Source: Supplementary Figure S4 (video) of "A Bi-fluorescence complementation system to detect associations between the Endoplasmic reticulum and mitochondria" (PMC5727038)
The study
The authors build a split-fluorescent-protein reporter for close contacts between the endoplasmic reticulum (ER) and the outer mitochondrial membrane, and test it in cultured cells. One half of the YFP Venus is anchored on the cytoplasmic face of the ER (V1-ER), the other on the mitochondrial outer membrane (V2-Mito). Neither half fluoresces alone; a signal requires the two halves to meet.

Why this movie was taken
It is the example of the reporter in living cells. According to the live-imaging methods, the cells are NSC34 (a mouse motor neuron-like line), with mitochondria labelled by MitoTracker CMXRos and imaged in a single confocal plane, two channels, at 37 °C, one frame every 4 s (0.25 fps). The colours are not stated for this file; green is presumably the reassembled Venus and magenta MitoTracker. No treatment is mentioned. One panel, 127 frames, no printed clock or scale bar; playback timing is not given.

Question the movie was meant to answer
Where does the reporter signal lie relative to mitochondria in a living cell, and how, if at all, do the two change over time?

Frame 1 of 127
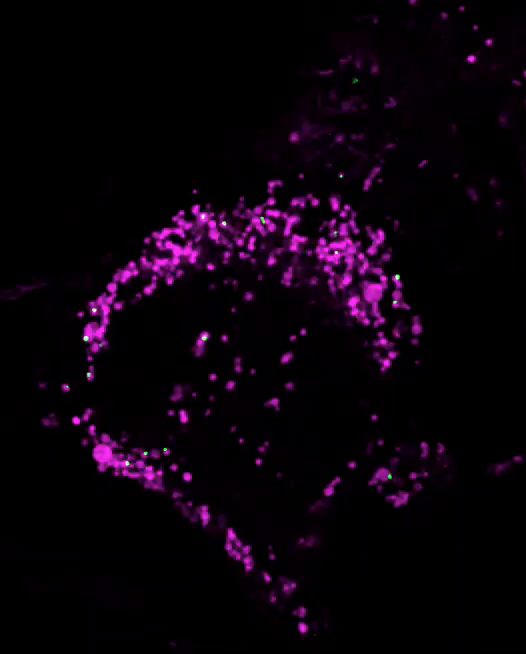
In this NSC34 cell, the ER and mitochondria are held close together at small contact sites, where cells generally pass calcium and lipids between the two organelles and where the ER can mark sites of mitochondrial division. The reporter puts half of Venus on each membrane, so it should fluoresce only where the membranes come close enough for the halves to join. In other systems this joining is essentially irreversible and the reporter can itself create contacts or distort organelles (PMC12713337), so a punctum may record, or even stabilise, a contact rather than follow its making and breaking. The movie can therefore test whether these sites travel with mitochondria.

At the start, mitochondria are mostly short rods and spheres, crowded in an arc and trailing into a tapering extension. Two round bodies, two to three times as wide as a typical mitochondrion, are filled evenly with MitoTracker. That evenness favours single swollen mitochondria over tight clusters; stress or expression of an outer-membrane tether could be the cause. The emptier centre is probably the nuclear region, with scattered mitochondria above or below it. CMXRos uptake implies the mitochondria were polarised when loaded.

Venus appears as only about twenty tiny puncta, nearly all on or beside a mitochondrion, often at its edge or tip. Most mitochondria carry none, so the detected contacts are sparse and focal. The ER itself is unlabelled, so its shape must be inferred.

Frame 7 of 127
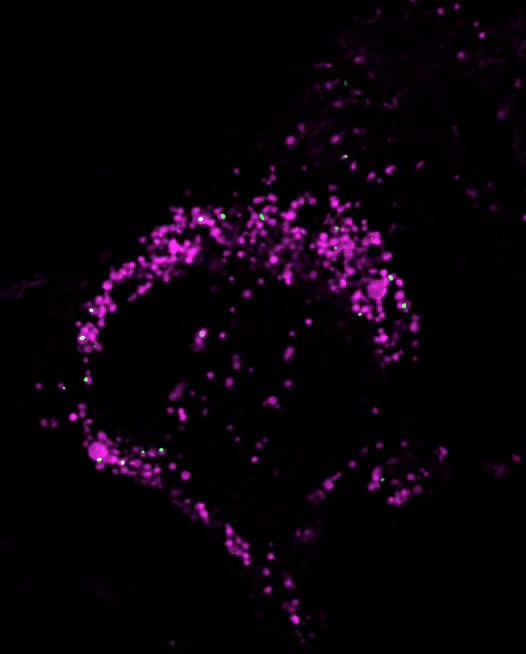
The ER-mitochondria contacts marked by Venus persist and ride along with their mitochondria over these six intervals, about 24 s at the stated rate. The pair of puncta on the outer side of the perinuclear arc and the punctum on the isolated mitochondrion in the nuclear region stay with the same neighbours. At the arc's end, two puncta beside the large round body shift slightly in different directions, the lower one along with adjacent mitochondria. This fits local tethers that let the two organelles move together, although irreversible Venus joining would also make contacts look stable.

The mitochondria mostly jostle in place, probably through short motor-driven pulls and cytoplasmic agitation; no long directed run stands out. Fainter puncta in the crowded arc come and go, as does the large body's sharpness, so movement through the single focal plane explains them better than contacts forming or breaking. The few puncta newly visible near the large bodies are equally ambiguous.

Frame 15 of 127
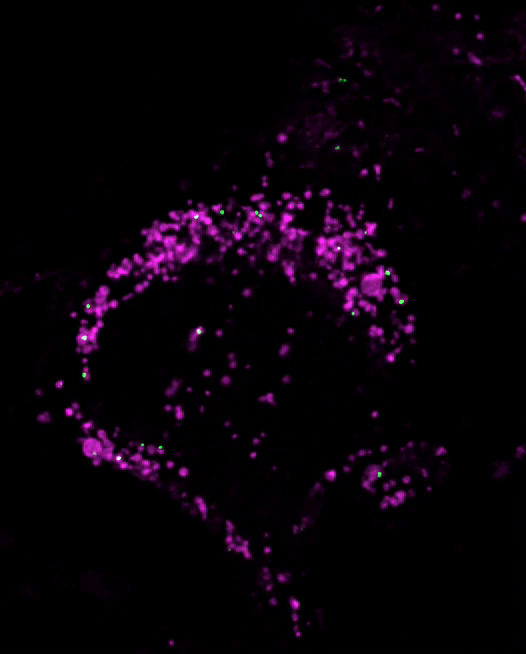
The ER-mitochondria contacts stay in place on their mitochondria over these eight intervals, about 32 s at the stated rate, with no clear gain or loss. The pair beside the large body near the arc's end, the two near the other large body, and the one at the tip of the lone nuclear-region mitochondrion all keep their neighbours. Much of their displacement is a small shift shared by much of the arc and the nuclear region, so moving together is weaker evidence for tethering than I implied earlier; keeping the same position on the mitochondrion is better evidence. The shift is not uniform: mitochondria at the far side of the nuclear region move more and in a different direction, so the cell is probably reshaping slowly as well as any drift of the stage.

At the top of the arc, an elongated Venus punctum now resolves into two. It alternated between merged and stretched in between, so it is probably two neighbouring contacts shifting or rotating rather than one dividing. Beyond the arc, in the dimmer region with thinner mitochondria, one punctum moves against the shift of the main cell. It has no bright partner, but in some frames it sits at the end of a faint, thin mitochondrion, so it may be a contact on a dim carrier. The lone outer punctum fades, which focus could explain.

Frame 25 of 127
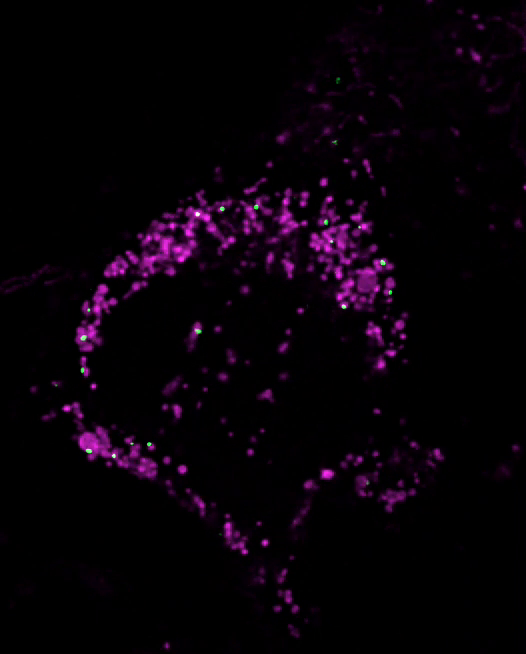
Most ER-mitochondria contacts hold their places over these ten intervals, about 40 s at the stated rate, while mitochondria around them keep rearranging. The contact on the lone nuclear-region mitochondrion stays near the same end. The two outer puncta beside the round body near the arc's end keep their order along its flank but shift relative to it by about the width of a small mitochondrion, so they probably belong to small neighbouring mitochondria rather than to the body itself.

Beyond the other large body, two puncta move toward it together, farther than the shift of the mitochondria around them and with their spacing kept. A shared ER tubule or linked mitochondria could carry both, but neither can be resolved.

The double punctum at the top of the arc soon looks single and stays so, fitting overlap or loss of one contact from focus. Nearby, a punctum in the cluster above the body at the arc's end swings between faint and bright from one frame to the next, is almost gone at frame 24 and is bright at 25. New Venus assembly should not come and go like this, because its chromophore matures over minutes, so a contact moving in and out of focus is likelier.

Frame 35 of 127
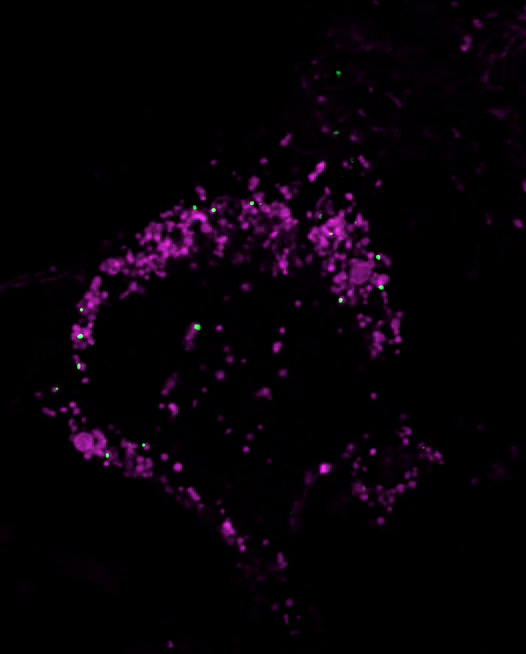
The ER-mitochondria contacts largely keep their arrangement over these ten intervals, about 40 s at the stated rate. The three Venus puncta around the large round body near the arc's end travel with it, changing position relative to it by only a few pixels, and the nuclear-region contact stays at the same end of its mitochondrion. Along the top of the arc, two neighbouring puncta draw closer as the crowded mitochondria there rearrange, so their carriers are probably separate.

The punctum in the cluster above the large body is strong briefly, then flickers down to a trace. Since joined Venus halves should not separate, passage through the focal plane explains this better than a transient contact. The punctum at the edge of the other large body also disappears, while the outer punctum that had faded is visible again.

The double punctum, which had looked single, repeatedly resolves again into a bright and a faint spot, supporting two adjacent contacts.

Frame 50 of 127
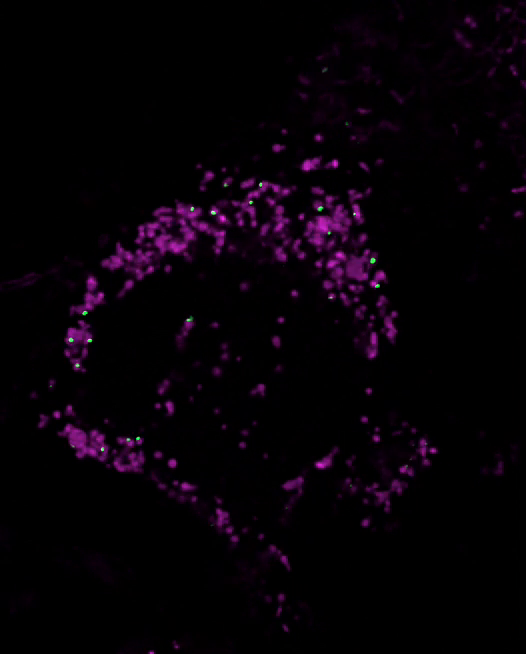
The ER-mitochondria contacts keep going with their mitochondria as these reorganise over about 60 s at the stated rate. The clearest event is at the top of the arc. The double Venus punctum first shows two comparable spots, which swing from side by side to one above the other and then move apart to more than twice their starting spacing. This confirms two contacts and suggests they sit on separate mitochondria, as each ends beside a different one in a part of the arc that has loosened. Fission of a shared carrier cannot be excluded, but no division is resolved.

The nuclear-region contact stays at the tip of its mitochondrion. Beside the large body near the arc's end, the outer contacts change position on its flank only a little, but in the last few frames the inner contact steps away toward the nuclear region together with its small mitochondrion. The body does not follow, so this contact belongs to the small mitochondrion. In the cluster above that body, faint puncta become bright again, supporting movement through focus over loss. Extra puncta near the other large body and along the arc's outer side appear late or intermittently, so they are not secure evidence of new contacts.

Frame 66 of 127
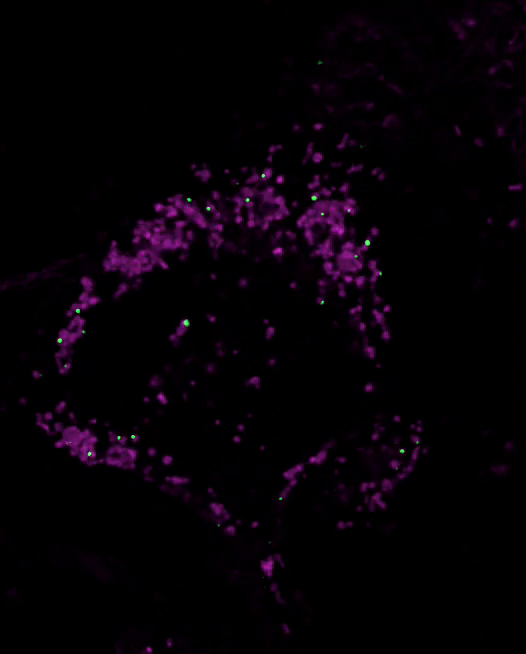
The ER-mitochondria contacts persist while the mitochondria carrying them rearrange over these 16 intervals, about 64 s at the stated rate. The two contacts that parted at the top of the arc keep drifting apart, ending about half as far again from each other, whereas the neighbouring pair keeps its distance. This supports separate carriers in the first pair. Beside the large body near the arc's end, the inner contact moves clear of the body early on, covering about the body's own width in some 16 s while staying on its small mitochondrion, then settles; a short motor-driven pull is the likeliest cause. The two puncta outside the body draw together, then spread, and the upper one slides along the flank farther than the body moves, strengthening the view that they too belong to separate small mitochondria.

The nuclear-region contact still caps the same end of its mitochondrion, although its Venus spot changes from lobed to compact. Toward the extension, the mitochondria now look drawn out into a tapered strand, with a punctum at its tip, which fits an ER tether there but does not show pulling. That punctum and the stronger ones in the nearby cluster appear intermittently, so they are probably entering focus, as may be the bright mitochondrion now in the extension.

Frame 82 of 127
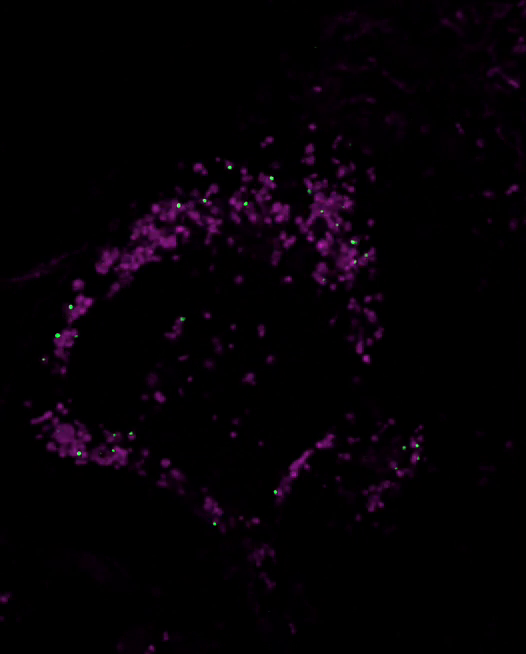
The ER-mitochondria contacts keep to their mitochondria while the carriers regroup over these 16 intervals, about 64 s at the stated rate. Around the large body near the arc's end, the two outer Venus puncta hold their spacing at first, then close to about half of it within a few frames and stay close. The innermost barely moves, and a dimmer contact farther down draws up toward the cluster. Such unequal moves fit separate small mitochondria pulled by motors or carried by a shifting ER, not one rigid scaffold. The body itself keeps a fairly even interior for about the first half of the interval and then loses its outline among small mitochondria. A swollen mitochondrion leaving the focal plane or changing shape fits this better than a cluster coming apart, since no separate members were visible in it before.

At the top of the arc, neighbouring contacts also shift independently, one pair tilting as it spreads late. The punctum tipping the tapered strand is now brighter and visible in most frames, favouring focus for its earlier intermittence. The nuclear-region contact stays at its mitochondrion's tip while its brightness swings about threefold from one frame to the next, near its maximum at frame 81 and low at 82. Swings this fast point to movement through focus, not to separation or bleaching.

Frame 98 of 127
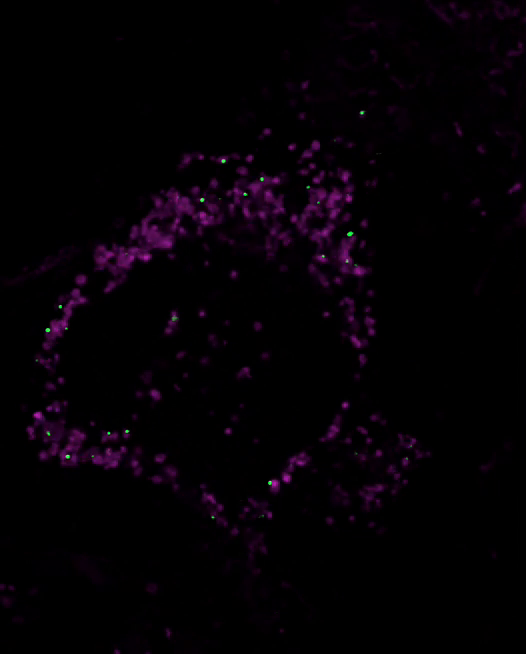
The ER-mitochondria contacts keep their local associations over these 16 intervals, about 64 s at the stated rate, but one mitochondrion changes abruptly. The other large round body, which carries a Venus contact at its edge, falls to about half its MitoTracker signal or less within two to three frames near frame 95, roughly 8-12 s. Its neighbours keep theirs, its Venus contact is still there and often bright, and the body remains as a faint disc of the same size. A swollen mitochondrion that suddenly depolarises or becomes leaky would do this, and is the likeliest reading; leaving the focal plane is possible but should blur its edge. CMXRos under laser light can trigger loss of mitochondrial potential in another cell line (PMC6009383).

At the top of the arc, two Venus puncta approach mainly in the first two-thirds of the interval, reducing their spacing by about 40%, then hold it. Farther along the arc, one punctum fades to a trace, probably by leaving focus.

The tapered strand opens a gap about midway, where a gap was already present before it looked continuous, and its lower part resolves into rounded pieces while its tip contact persists. Abutting mitochondria sliding apart explain the gap better than fission.

The nuclear-region contact is now weaker and lies over its mitochondrion rather than clearly capping it, suggesting rotation or a focus shift. A punctum brightens beyond the arc on a faint mitochondrion; focus is likelier than new Venus assembly.

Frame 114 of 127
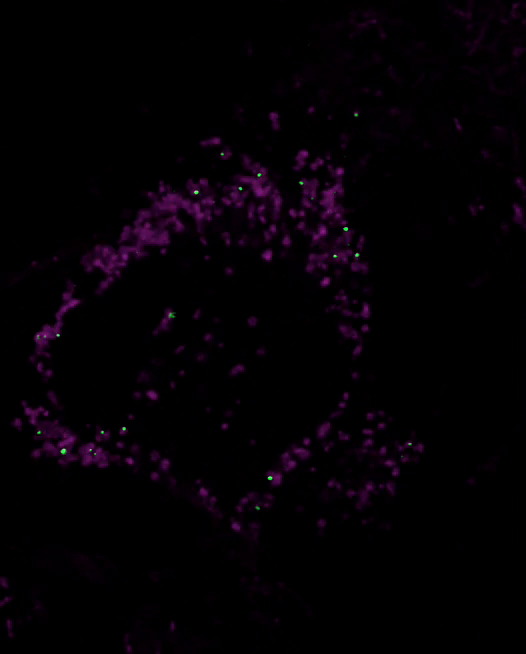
The ER-mitochondria contacts remain with their mitochondria, but some relocate quickly over these 16 intervals, about 64 s at the stated rate. On the narrow strand of mitochondria along one side of the nuclear region, the upper Venus contact holds its place for roughly 40 s, then moves down toward its neighbours, covering three to four mitochondrial widths in about 12 s while those neighbours stay put. Three puncta finish lined up across the strand. A short motor-driven run or a shifting ER tubule could carry it, although merging with its neighbours makes its identity uncertain at the end.

At the opposite end of the arc, two contacts converge, overlap and separate again below a brighter contact that barely changes. Their carriers are probably separately mobile; which punctum is which cannot be followed through the overlap. The pair that approached at the top of the arc keeps its spacing.

The large round body that lost its MitoTracker stays a faint disc, and the Venus contact at its edge remains, often bright, so losing the dye did not remove the contact.

The nuclear-region contact stays weak and flickers, ending at its brightest of this interval, about half its early level, and again at the edge of its mitochondrion. This suggests focus or rotation but does not exclude some bleaching.

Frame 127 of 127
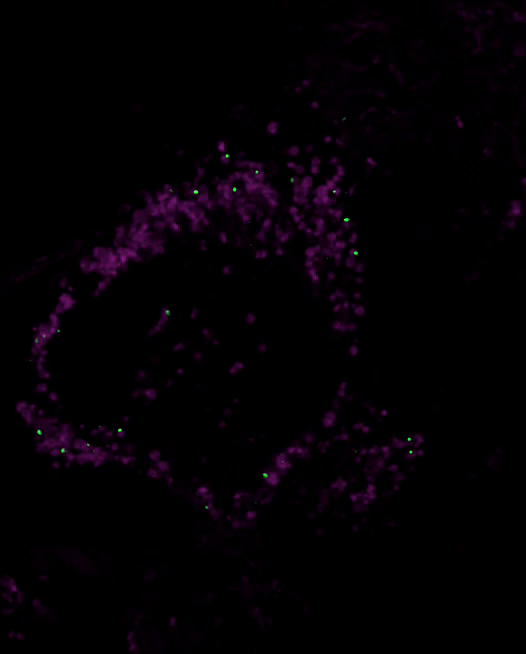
The ER-mitochondria contacts stay with their mitochondria to the end of the movie, and over these last 13 intervals, about 52 s at the stated rate, their brightness changes more than their arrangement. The contact just outside the top of the arc drops to a trace or vanishes and returns several times, often within one or two frames, beside a mitochondrion. Near the extension, the contact below the bright one strengthens, flickers and then fades to almost nothing while its neighbour persists. Such swings are unrelated between contacts, so they do not come from a shared change of focus or illumination. Venus matures over minutes, so they favour each carrier moving through the focal plane over contacts forming or breaking.

Real movement is modest: along the arc's outer side, one contact pulls away late from a steadier neighbour, fitting separately mobile carriers. The nuclear-region contact alternates between lobed and compact while still at the same mitochondrial end. It briefly regains its early brightness near frame 126, which argues against bleaching as the main cause of its weak spell, and is dimmer again at the last frame.

Overall, the reporter marks sparse, durable sites that move with mitochondria. Without an ER label, and with Venus joining probably irreversible, this durability cannot be taken as the lifetime of natural contacts.

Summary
The ER touches mitochondria at small sites that, in cells generally, support calcium and lipid exchange. Here each membrane carries half of Venus, so signal appears where the two come close enough to join. Over about 504 s at the stated rate, the NSC34 cell kept about twenty visible puncta, nearly all on or beside short mitochondria, while most mitochondria carried none. The clearest, on a mitochondrion in the nuclear region, stayed near the same end throughout, though weaker and at times less clearly at the tip from about 330 to 470 s. Mitochondria mostly jostled and regrouped within a cell that slowly shifted and reshaped. At the top of the arc, a double punctum separated at 136–196 s and drifted farther apart to about 260 s, showing two contacts probably on different carriers; another pair approached at 324–388 s. Many puncta flickered independently of each other, best explained by each passing through the focal plane. Meanwhile MitoTracker fell steadily to about a third, one large round body suddenly lost much of its MitoTracker near 376 s, and the extension lost most of its visible mitochondria.

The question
The reporter lies in sparse foci on or next to mitochondria, often at an edge or tip, rather than covering them. In sampled frames at least 94% of puncta touched stained mitochondria, against about 42% expected from the area these cover. Most followable foci move with neighbouring mitochondria, while nearby foci can move independently. The movie answers location fairly clearly (frames 1, 25 and 50) and change over time only partly. The nuclear-region contact in frames 1, 25, 50 and 127 best shows durability; frames 35–66 show independent movement, including one contact riding away from the arc's end on its own small mitochondrion (frames 47–54). A few foci beyond the arc have only a faint partner (frames 15 and 98). No making or breaking of a contact is secure: one plane confounds appearance with focus, the ER is unlabelled, and Venus joining is probably irreversible and may itself stabilise contacts (PMC12713337).

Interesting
MitoTracker falls smoothly from the first frame to about a third, by a similar factor in the arc, the nuclear region and the dimmer region beyond the arc, while many Venus puncta stay bright (their peaks are partly saturated, so some Venus loss could be hidden). So uniform a decline makes bleaching likeliest; gradual loss of membrane potential is less likely but not excluded. Varying laser dose, and low-dose TMRM with an uncoupler control, would separate them.

The two large round bodies have even interiors, unlike the clustered mitochondria around them, so I moderately favour swollen mitochondria. The one near the arc's end loses its outline around frames 74–82. The other drops to about half its signal or less within two to three frames near frame 95, yet remains a faint disc of the same size with its Venus contact at the edge. Sudden depolarisation or leakage is the likeliest reading, possibly through light damage: laser-irradiated CMXRos can trigger loss of mitochondrial potential in another cell line (PMC6009383). A focus change remains possible. Fast z-stacks, lower laser dose, and cells without the reporter would test this, and whether the tether causes the swelling.

Mitochondria reach far down the tapering extension in frame 1, but few are visible there by frames 98–127, even after allowing for the general dimming. Over the same time the mitochondria at its base gather and draw toward the nuclear region. Transport toward the cell body or retraction of the process would fit; mitochondria leaving the focal plane remains possible. A membrane label, volume imaging and microtubule disruption with nocodazole would help.

